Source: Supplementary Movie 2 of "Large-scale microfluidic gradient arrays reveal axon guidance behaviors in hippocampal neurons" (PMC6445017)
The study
The authors built an array of 1024 open microfluidic chambers, seeded at about one cell per chamber, and used time-lapse microscopy to follow axon growth from isolated primary mouse hippocampal neurons (embryonic day 18) exposed to gradients of the diffusible guidance protein netrin-1.

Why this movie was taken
It is an example of one neuron in one chamber. The image is phase contrast, with no fluorescent marker shown. The large central rectangle is the chamber (about 200 by 300 µm, laminin-coated glass floor); the rows of narrow channels on its left and right are microjets that deliver fluid. Gradient experiments began about 24 h after plating. Plain medium flows from both sides for the first 2 h; netrin-1 then starts (target slope about 1 ng/mL per µm). The white wedge labelled "+ Netrin-1" shows the gradient, highest at the left. One frame every 30 min for 12 h; printed clock in h:min. Scale bar 50 µm.

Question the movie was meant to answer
How do the neuron's processes grow before and after netrin-1 is applied, and does their direction bear any relation to the gradient?

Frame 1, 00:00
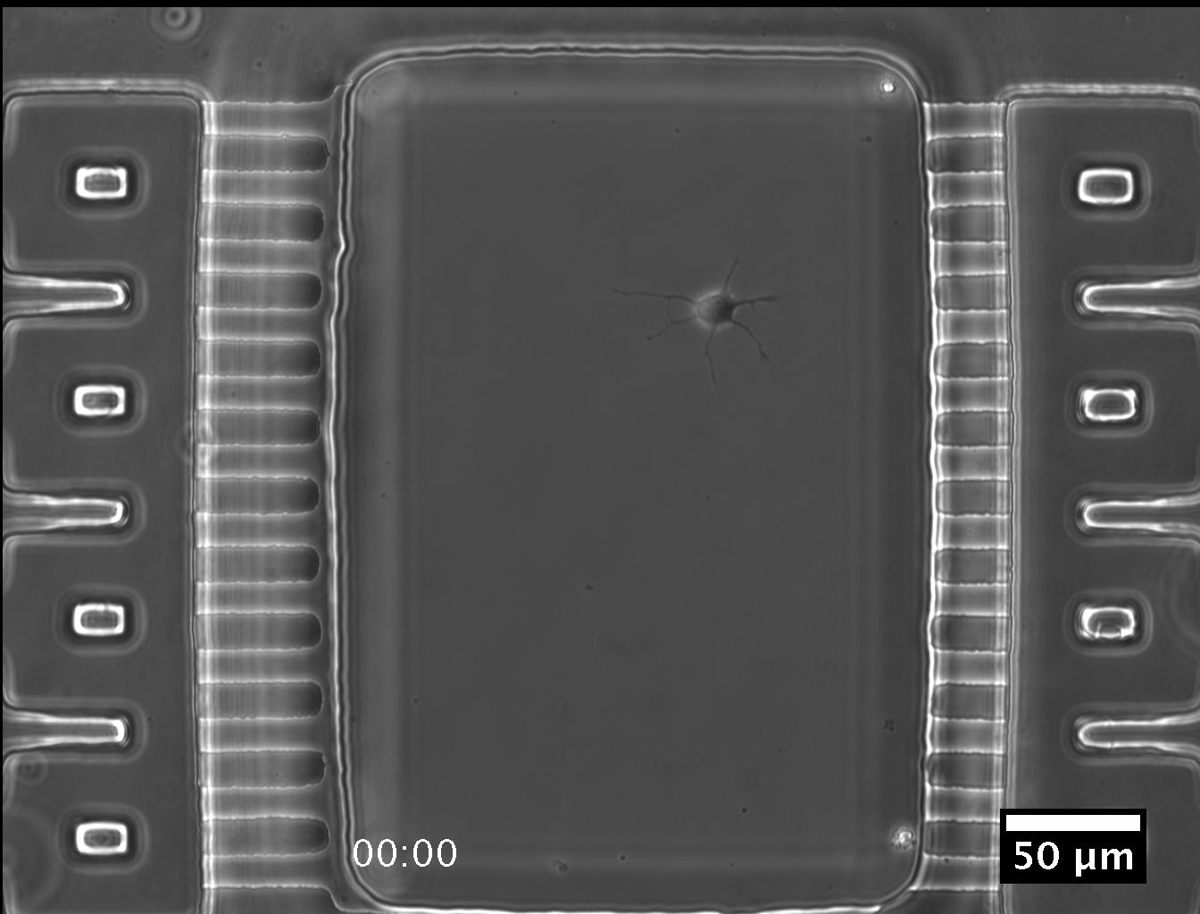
This lone embryonic hippocampal neuron is still choosing its axon: about a day after plating, its rounded soma, bright-edged in phase contrast, sends out six or so thin neurites in all directions. The longest reaches roughly 30 µm toward the left-hand microjets and the others are mostly 15–20 µm, so none clearly dominates. That fits the multipolar "stage 2" known from culture work, in which similar neurites extend and retract until one breaks away as the axon.

Each neurite is built on microtubules and ends in an actin-rich growth cone, which pulls against the laminin-coated glass through integrins and samples the medium. Netrin-1 can bias this machinery: through its receptor DCC it typically promotes actin assembly and adhesion on the side facing more ligand, although the response can weaken or turn to repulsion depending on receptors (UNC5), cAMP and substrate.

With no other cell visible in the chamber, contact with neighbours should not steer the processes. Only plain medium flows now, so the next two hours give this cell's own baseline, before netrin-1 arrives highest on the left. The longest neurite already points that way without any gradient, so later leftward growth alone would not prove attraction; a change in growth rate or a turn after onset would be more telling.

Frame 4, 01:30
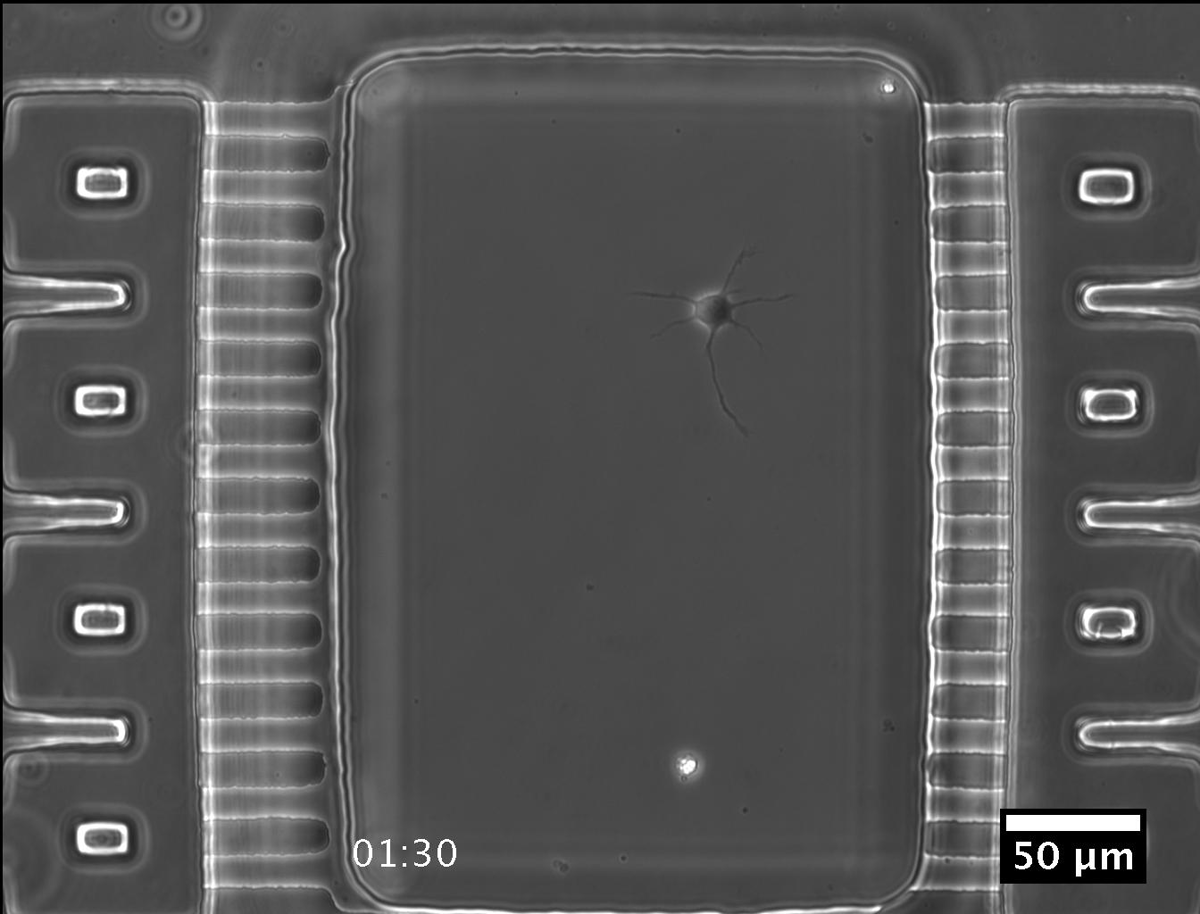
The neuron is breaking symmetry before any netrin-1 arrives: a once-short neurite on the lower side of the soma, about 20 µm long at the start, has become the longest and is now the leading axon candidate. It surges to roughly 40 µm in the first half hour and 53 µm by 01:00, with a small side branch partway along. By 01:30 the branch is gone and the tip has pulled back by about 10 µm, to 42–43 µm. Its growth cone is probably switching between microtubule-supported advance and actomyosin-driven retraction, so the choice may still be reversible.

Meanwhile the left-pointing neurite, initially longest, shortens by about 7 µm, as expected if neurites compete for limited material or growth signals. Starting length therefore did not predict the leader.

The leader leaves the soma almost straight across the coming gradient's axis, but its newer, outer third has curved to a heading about 45° away from the future netrin-1 source. Neither rapid extension, nor retraction, nor a bend to that side therefore requires netrin-1 in this cell.

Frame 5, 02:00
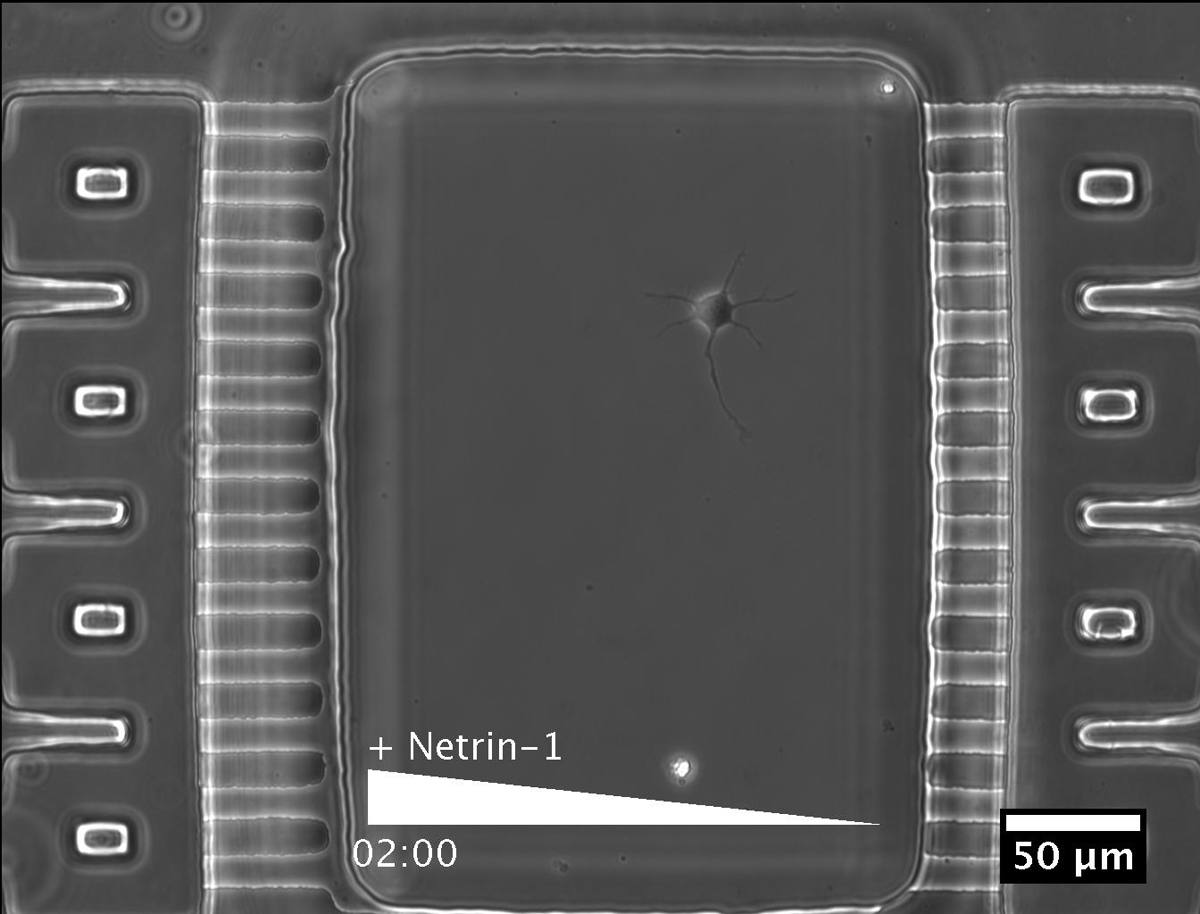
The neuron enters the netrin-1 phase with its axon candidate nearly paused. Over this half hour the lower neurite gains at most a few micrometres, ending near 45 µm, but its end changes from a tapered point to a small, splayed tip. The growth cone has probably respread its actin-rich edge after the earlier pull-back. In other cultured neurons, growth cones often widen while paused, before advancing or branching, so this tip may be exploring rather than collapsing.

The left-pointing neurite loses about another 5 µm and bristles with fine side filopodia, while the right-hand one keeps its length but puts out a short twig. The minor processes are still turning over and exploring.

None of this can be credited to netrin-1. The gradient label first appears in this frame, and the ligand still needs probably minutes to spread across the chamber and act through its receptors. This is therefore the end of the baseline: a leader already chosen for now, its outer part already angled about 45° away from the coming source, and a shrinking neurite on the side facing that source.

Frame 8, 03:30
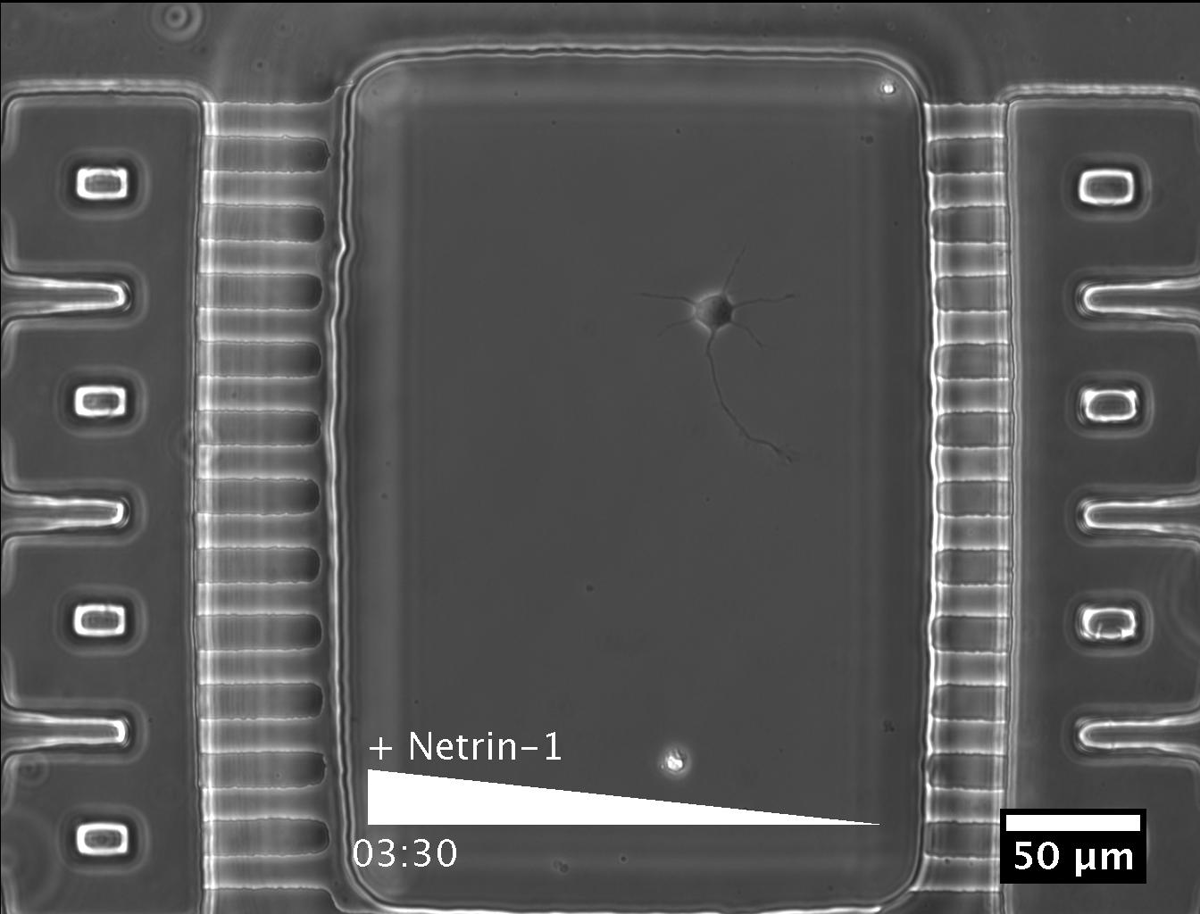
The neuron's axon candidate resumes growing and turns further away from the netrin-1 source. After the pause it adds about 17 µm, reaching roughly 62 µm by 03:30 at a fairly even 5–6 µm per half hour. This supports the earlier reading that the splayed growth cone was exploring. It forks by 02:30, and by 03:00 the new end runs within about 20° of straight down the gradient, as if microtubules had entered the far-side prong while the other withdrew. By 03:30 the tip advances more obliquely, still away from the source.

The timing allows a repulsive response, for example through UNC5 with or without DCC; laminin, the coating here, turns netrin-1 attraction into repulsion in frog retinal growth cones (PMC6080411). The movie does not establish one. The neurite already pointed about 45° this way in plain medium, so the new turn is only some 30°, and growth cones also turn spontaneously on uniform laminin.

The right-hand minor neurite responds too, or at least coincides: by 02:30 it is about 4 µm longer with several side twigs, by 03:00 its growth cone flares, and by 03:30 it is back to its earlier length. The left-pointing one rebounds by about 6 µm and then loses half of that. Both sides therefore flicker after onset, and neither is lastingly drawn out or driven back.

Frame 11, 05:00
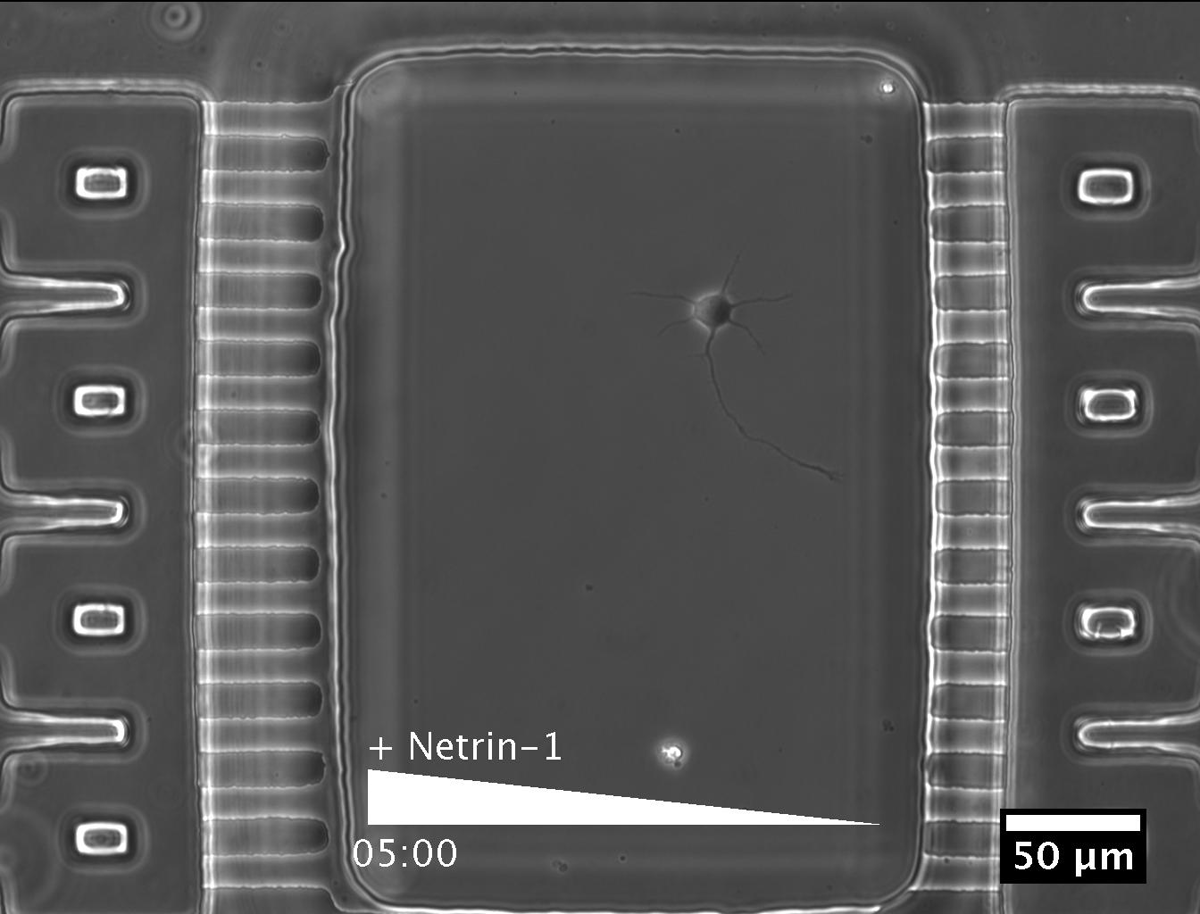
The neuron's leading neurite keeps extending down the netrin-1 gradient, from about 62 to 83 µm. Its tip averages roughly 7 µm per half hour, unevenly but with no clear retraction, unlike the surge and pull-back of the baseline. Averaged over time its pace is only slightly above the plain-medium one. The older shaft stays nearly in place, so new length is being added near the tip. The growth cone remains small and alternately splayed and tapered; actin-rich protrusions are probably probing the laminin while microtubules consolidate the path behind them. Fine filopodia also come and go at the base of the shaft, one of them several micrometres long toward the netrin-1 side at 05:00.

The tip has moved about 18 µm down the gradient since 03:30, which at the target slope means about 18 ng/mL less netrin-1. This heading, some 20° off the gradient axis, fits repulsion or simple persistence after the earlier turn; no attractive turn is visible.

The left-pointing neurite gains perhaps 2–3 µm and the upper one shortens slightly. The leader is now more than three times longer than any sibling, so axon specification is becoming convincing by shape, though no molecular marker confirms it.

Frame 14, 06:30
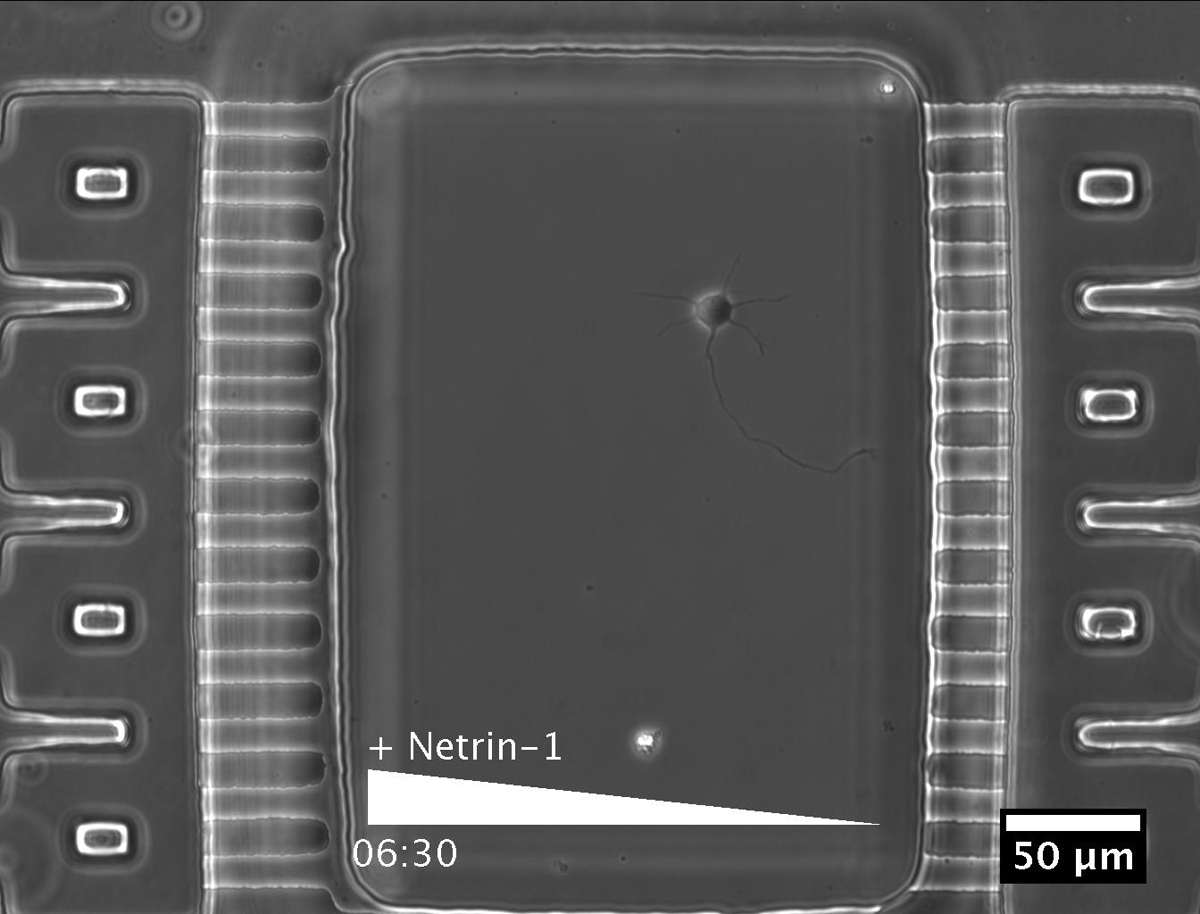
The neuron's axon candidate makes a second sharp turn, then stalls. Within half an hour its growth cone abandons the old heading: by 05:30 a new segment of about 16 µm runs from a fresh bend just behind the previous tip, with a forked end. By 06:00 one prong is gone, the other has lengthened and curved to point straight down the gradient, and only small spikes mark the bend. Probably the growth cone re-formed on its flank, and microtubules then stabilised the successful prong while actin in the other withdrew, much like the earlier fork-then-select steering.

The axon reaches roughly 99 µm by 06:00, but by 06:30 its tip has stopped, curled sideways and perhaps retracted 2–3 µm.

The turn is some 45°, yet it swings from about 20° on one side of the gradient axis to about 27° on the other. The axon thus changes direction without changing its overall course away from the source. A netrin-1 signal varying only along the gradient does not explain such a swing by itself; spontaneous steering around a down-gradient course, or altered laminin or flow near the wall some 20 µm away, could contribute.

The lower-right minor neurite lengthens slightly and hooks, while the left-pointing one holds near 22 µm, so netrin-1 is not visibly drawing it out.

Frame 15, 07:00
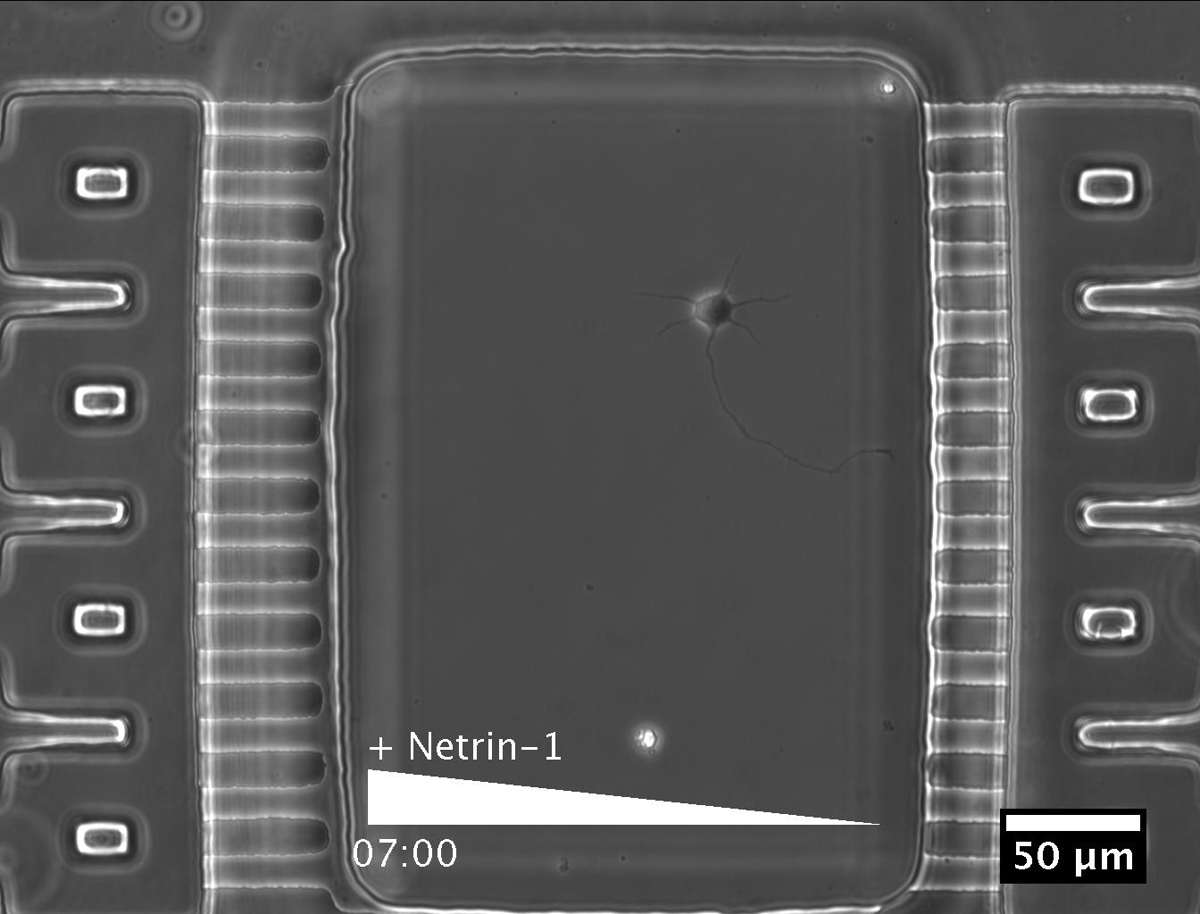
The axon candidate comes out of its stall and grows almost straight down the gradient, adding about 6 µm in this half hour, close to its rate before the pause. The curled tip seen at 06:30 has moved forward, leaving a thin, straight process behind it, and ends in a smaller hook or fork, while the older shaft and its bend stay in place. The growth cone has again advanced from the tip and still probes to the side. Probably its actin-rich edge regained traction on the laminin and microtubules followed. The stall was therefore a brief pause, not a lasting collapse.

The axon is now about 104 µm long, and its tip, roughly 12 µm from the low-netrin wall, should sense some 6 ng/mL less ligand than at 06:30 if the target slope holds. This renewed heading fits repulsion, but also persistence of the segment selected at 06:00.

The left- and right-pointing minor neurites keep their lengths, the right one with a fine side twig, and the lower-right one loses its hook and a few micrometres. Changes that small are within ordinary neurite turnover.

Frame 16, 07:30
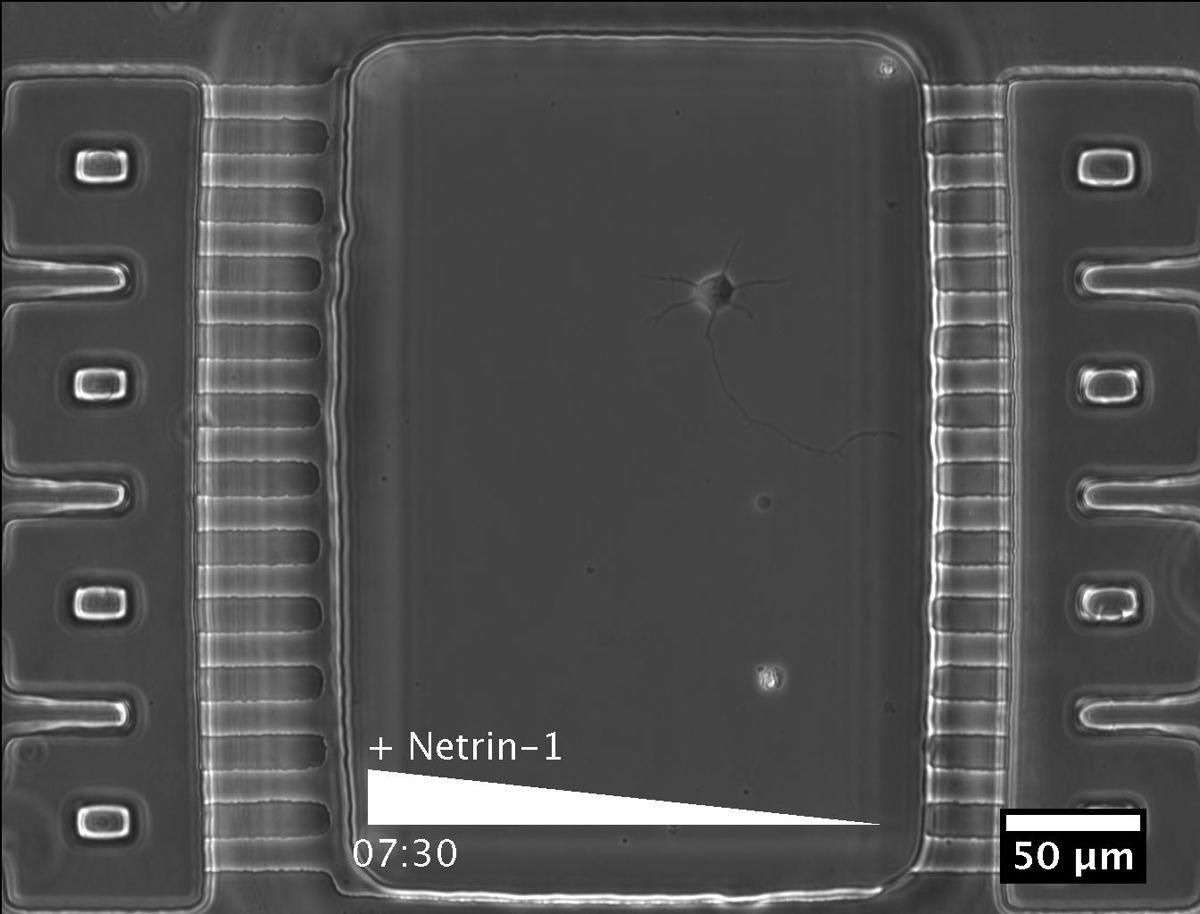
The axon candidate keeps growing down the gradient but at about half its previous pace, as it closes on the low-netrin wall. Its tip gains roughly 3 µm this half hour, against about 6 µm in the one before, bringing the axon to about 106 µm and the tip to some 8–9 µm from the wall. The older shaft and both bends hold their shape, so the laminin-anchored length is stable and growth remains confined to the tip. The hook has gone and the thin end tapers along the gradient, with no fork or reversal to suggest new steering.

The minor neurites rearrange more than in any recent interval. The left-pointing one drops from about 22 to 15–16 µm and the right-hand one loses perhaps 2 µm, while the lower-left one grows about 4–5 µm and forks. Loss and gain occur side by side facing the netrin-1 source, which fits ordinary turnover or redistribution of material better than a directional response.

A mechanical cause is also possible. The whole field shifts and darkens between these frames and loose bodies in the chamber jump by tens of micrometres, so the chamber was probably moved or its flow disturbed; this could have tugged on weakly attached tips or briefly slowed the growth cone. Falling netrin-1 is a weaker explanation for slowing, since this axon grew quickly in plain medium.

